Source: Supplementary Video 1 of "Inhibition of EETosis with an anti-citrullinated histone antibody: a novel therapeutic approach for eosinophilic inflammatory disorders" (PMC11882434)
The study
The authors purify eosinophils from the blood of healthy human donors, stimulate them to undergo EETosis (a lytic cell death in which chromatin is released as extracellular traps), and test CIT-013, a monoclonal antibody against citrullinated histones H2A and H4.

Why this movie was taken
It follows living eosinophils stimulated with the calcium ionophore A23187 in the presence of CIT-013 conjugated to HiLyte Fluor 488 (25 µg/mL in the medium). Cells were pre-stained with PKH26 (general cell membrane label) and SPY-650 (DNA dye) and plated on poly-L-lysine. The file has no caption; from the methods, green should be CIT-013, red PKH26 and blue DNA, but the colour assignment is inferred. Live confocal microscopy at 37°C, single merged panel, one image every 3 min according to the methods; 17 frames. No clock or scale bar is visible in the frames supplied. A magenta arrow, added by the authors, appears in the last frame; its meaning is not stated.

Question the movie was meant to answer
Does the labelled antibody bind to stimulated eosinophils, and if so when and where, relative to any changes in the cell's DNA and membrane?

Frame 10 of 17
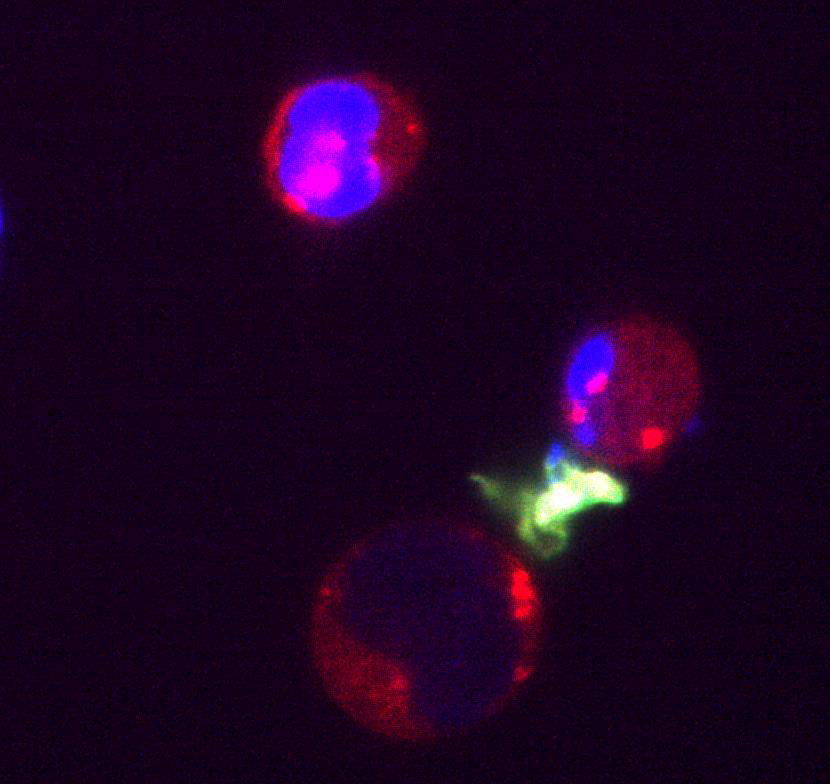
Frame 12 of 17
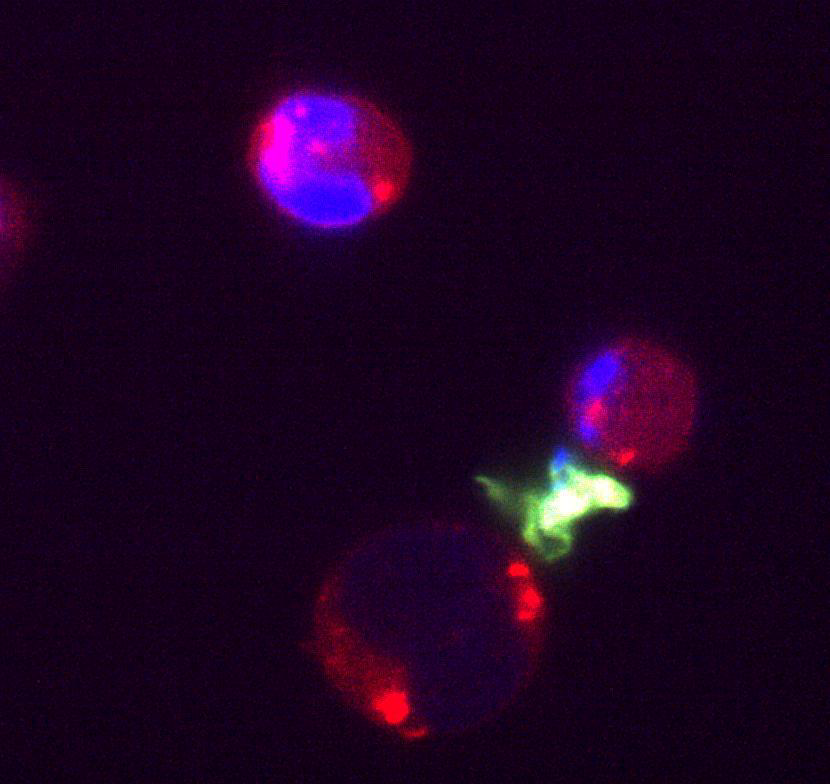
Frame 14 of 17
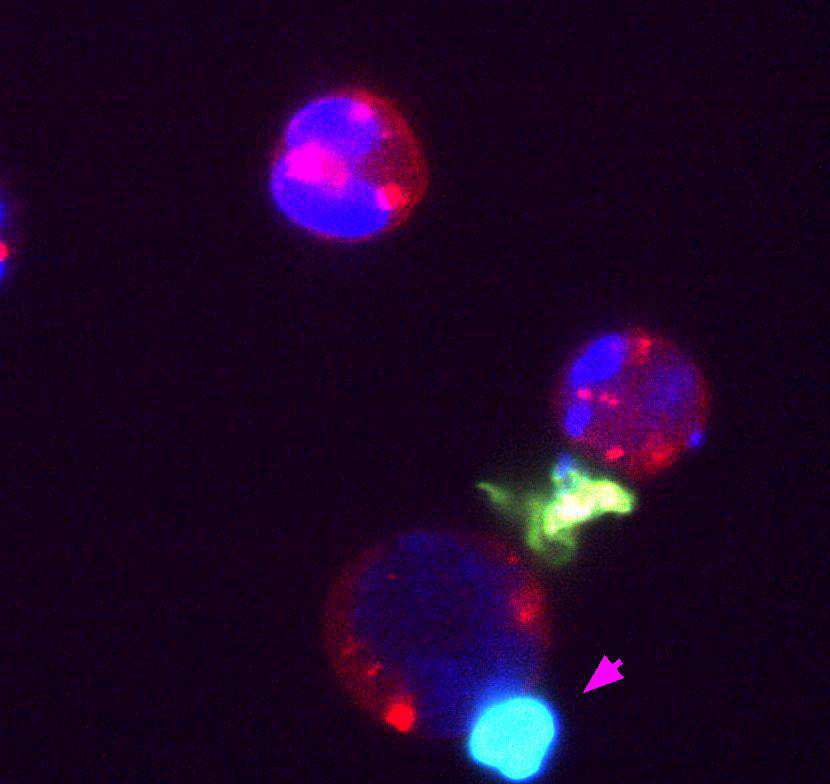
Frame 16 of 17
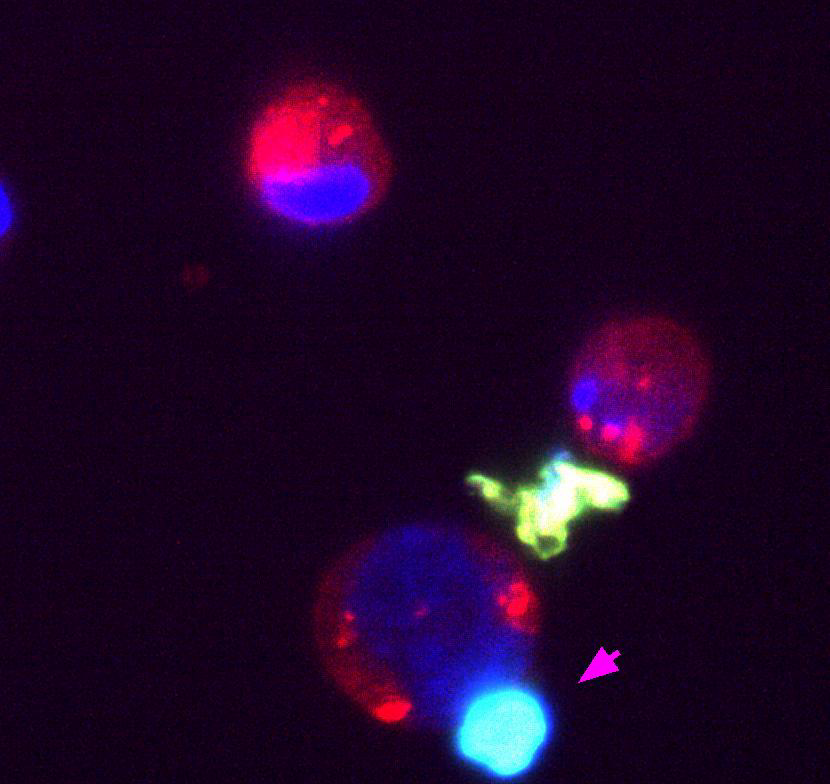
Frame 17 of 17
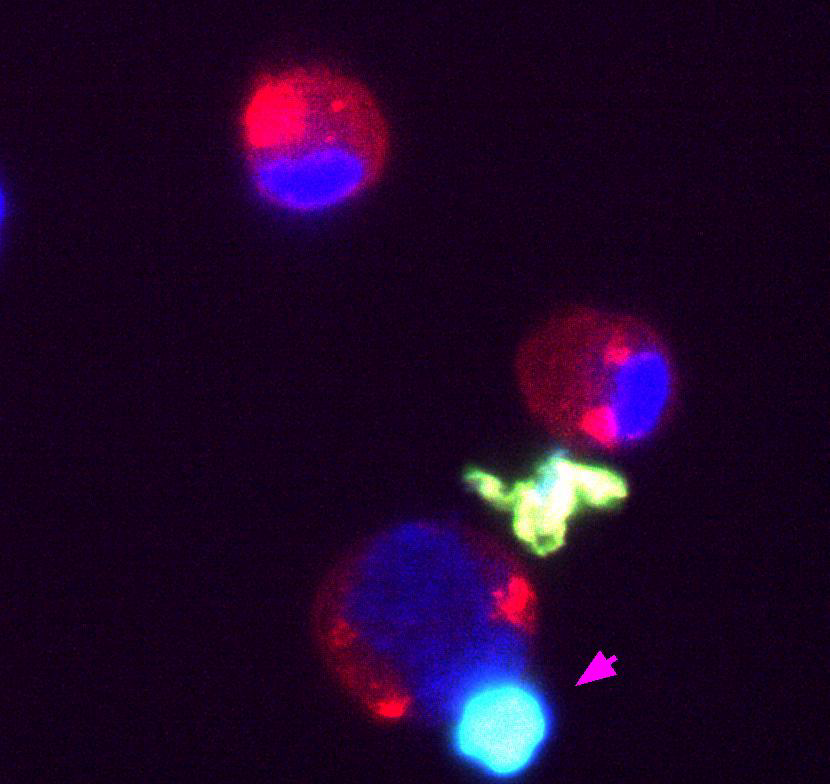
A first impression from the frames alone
Enclosed chromatin gains DNA signal and becomes mottled after the body appears. Seen: the interior is faint and even in frames 10-12, then brightens progressively in frames 13-17, including on the side far from the body. By frames 16-17 it looks patchy, and the DNA zone looks somewhat smaller beside a wider PKH26 band. Simple drainage through a breach predicts dimming. Inference: dye may enter through a leak, chromatin may re-condense as medium ions or granule cationic proteins reach it, or it may settle into the plane. The size change was judged by eye.

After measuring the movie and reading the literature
Trapped DNA brightens after the cell ruptures
In the one eosinophil seen to rupture in this movie, the DNA left inside became about five times brighter over the next five frames, most likely because DNA dye leaked in, although the cause was not tested.

What is not known comes first: this is one rupturing eosinophil in one movie, with no second movie, impermeant dye, z-stack or labelled histone. The rise in signal is seen; its cause is inferred.

This cell has a round nucleus (frames 8-9), then chromatin spread through the cell (10-12), then a bright antibody-coated chromatin body outside the cell edge (13-17). Chromatin left inside is flat for three frames and then brightens in each of the next five, to 5.2 times its earlier level. Outside the cell, equally far from the body, nothing changes, so this is not glow. The membrane ring keeps its sharpness. The two neighbouring cells do not share the rise, but their signals swing up to twofold, so they are a poor control and some focus contribution remains possible.

The finding's other two parts weaken on checking. With one fixed mask the DNA zone falls by up to a fifth in frames 14-15, then partly re-expands while still brightening; the net loss is about a tenth. My first figure of a quarter was inflated by the mask. Patches in late frames are real, but their contrast relative to the mean does not rise. Late frames degraded to early quality correlate slightly better than early ones, so a modest increase in patchiness is neither shown nor excluded.

The likeliest cause is ordinary: after rupture, more DNA dye reaches the chromatin. The estimated total rises from 42-68 units to at least 295, although that sphere estimate drifts 1.5-fold even before rupture. The cells sat in 1 µM dye with no later wash described, a related probe is fluorogenic and weakly bound, and the paper's Supplementary Fig 5 shows impermeant Sytox in unreleased nuclei of antibody-treated cells. Brighter binding of the same dye, or focus, cannot be excluded; compaction explains only about 1.2-1.4 times.

Antibody signal inside stays at the crosstalk level (1.57 observed, 1.49 predicted). A chromatin plug that admits dye but not antibody would be new, but three of three stills in Fig 5B show antibody over much of the chromatin, so I hold it at 10% and only for this cell.

The paper neither mentions nor plots the brightening. Gradual permeabilisation staining retained DNA is known in neutrophils (PMC10285529). What remains is one timed eosinophil example, and a caution, based on this cell, against reading this DNA channel as DNA amount or compaction across rupture.

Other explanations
1. Same dye, brighter or tighter bound after loss of efflux or a change in ions/proteins (about 15%): same timing, cannot be separated here. Ca2+-driven uptake of a cationic dye without lysis is known (PMC7948979) but does not predict onset at the rupture frame.
2. Focus, settling or change of optical plane (about 12%): for, neighbours swing up to about 2x and the green aggregate gains and sharpens about 25-30% in f15-17; against, rise is smooth, starts at f13, ring sharpness has no trend.
3. Re-condensation as main cause (about 5%): net area change only -10%, with partial re-expansion in f16-17 while brightness still rises. A minor contribution is possible, and slightly greater patchiness is not excluded.
4. Glow: excluded beyond about 110 px, present within about 80 px.
5. Display rescaling: excluded by steady background.

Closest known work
Nearest, PMC10285529 (opened): neutrophils forming NETs gradually become permeable, and impermeant dye stains DNA still inside to varying degrees. Same: dye signal in retained chromatin with leak. Left as new: a frame-by-frame rise in one eosinophil beside an antibody-bound extruded body, with a nominally permeant dye.
PMC4600740 (opened): SiR-Hoechst is fluorogenic, weak and efflux-limited in some cells. PMC8720079 (opened): size-dependent dextran passage in secondary necrosis. PMC6138659 (opened): chromatin swelling then rupture in neutrophils; area followed, intensity normalised. PMC8166830 (opened): therapeutic antibody binds pre-NETs still apparently intracellular; proposes entry or binding of protruding chromatin. PMC5423591 (opened): Hoechst/PI timing. PMC7948979 (opened): Ca2+-triggered dye uptake without lysis. PMC3599614 (opened): no comparable result. PMC7132277 could not be opened.

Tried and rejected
My own -25% shrinkage: mostly a mask effect, now about -10% net. My neighbour control: thresholded and too weak. Re-condensation as main cause. A clear rise in mottling (not shown, though degraded late frames correlate slightly above early ones). A front or lasting edge gradient across the far half: profiles 0.88-1.05 of centre within the zone in f13-17, excluding the outermost edge bin. Slow antibody entry: 1.57 observed against 1.49 predicted crosstalk. Glow and rescaling. Searches found no report of this event in eosinophils.

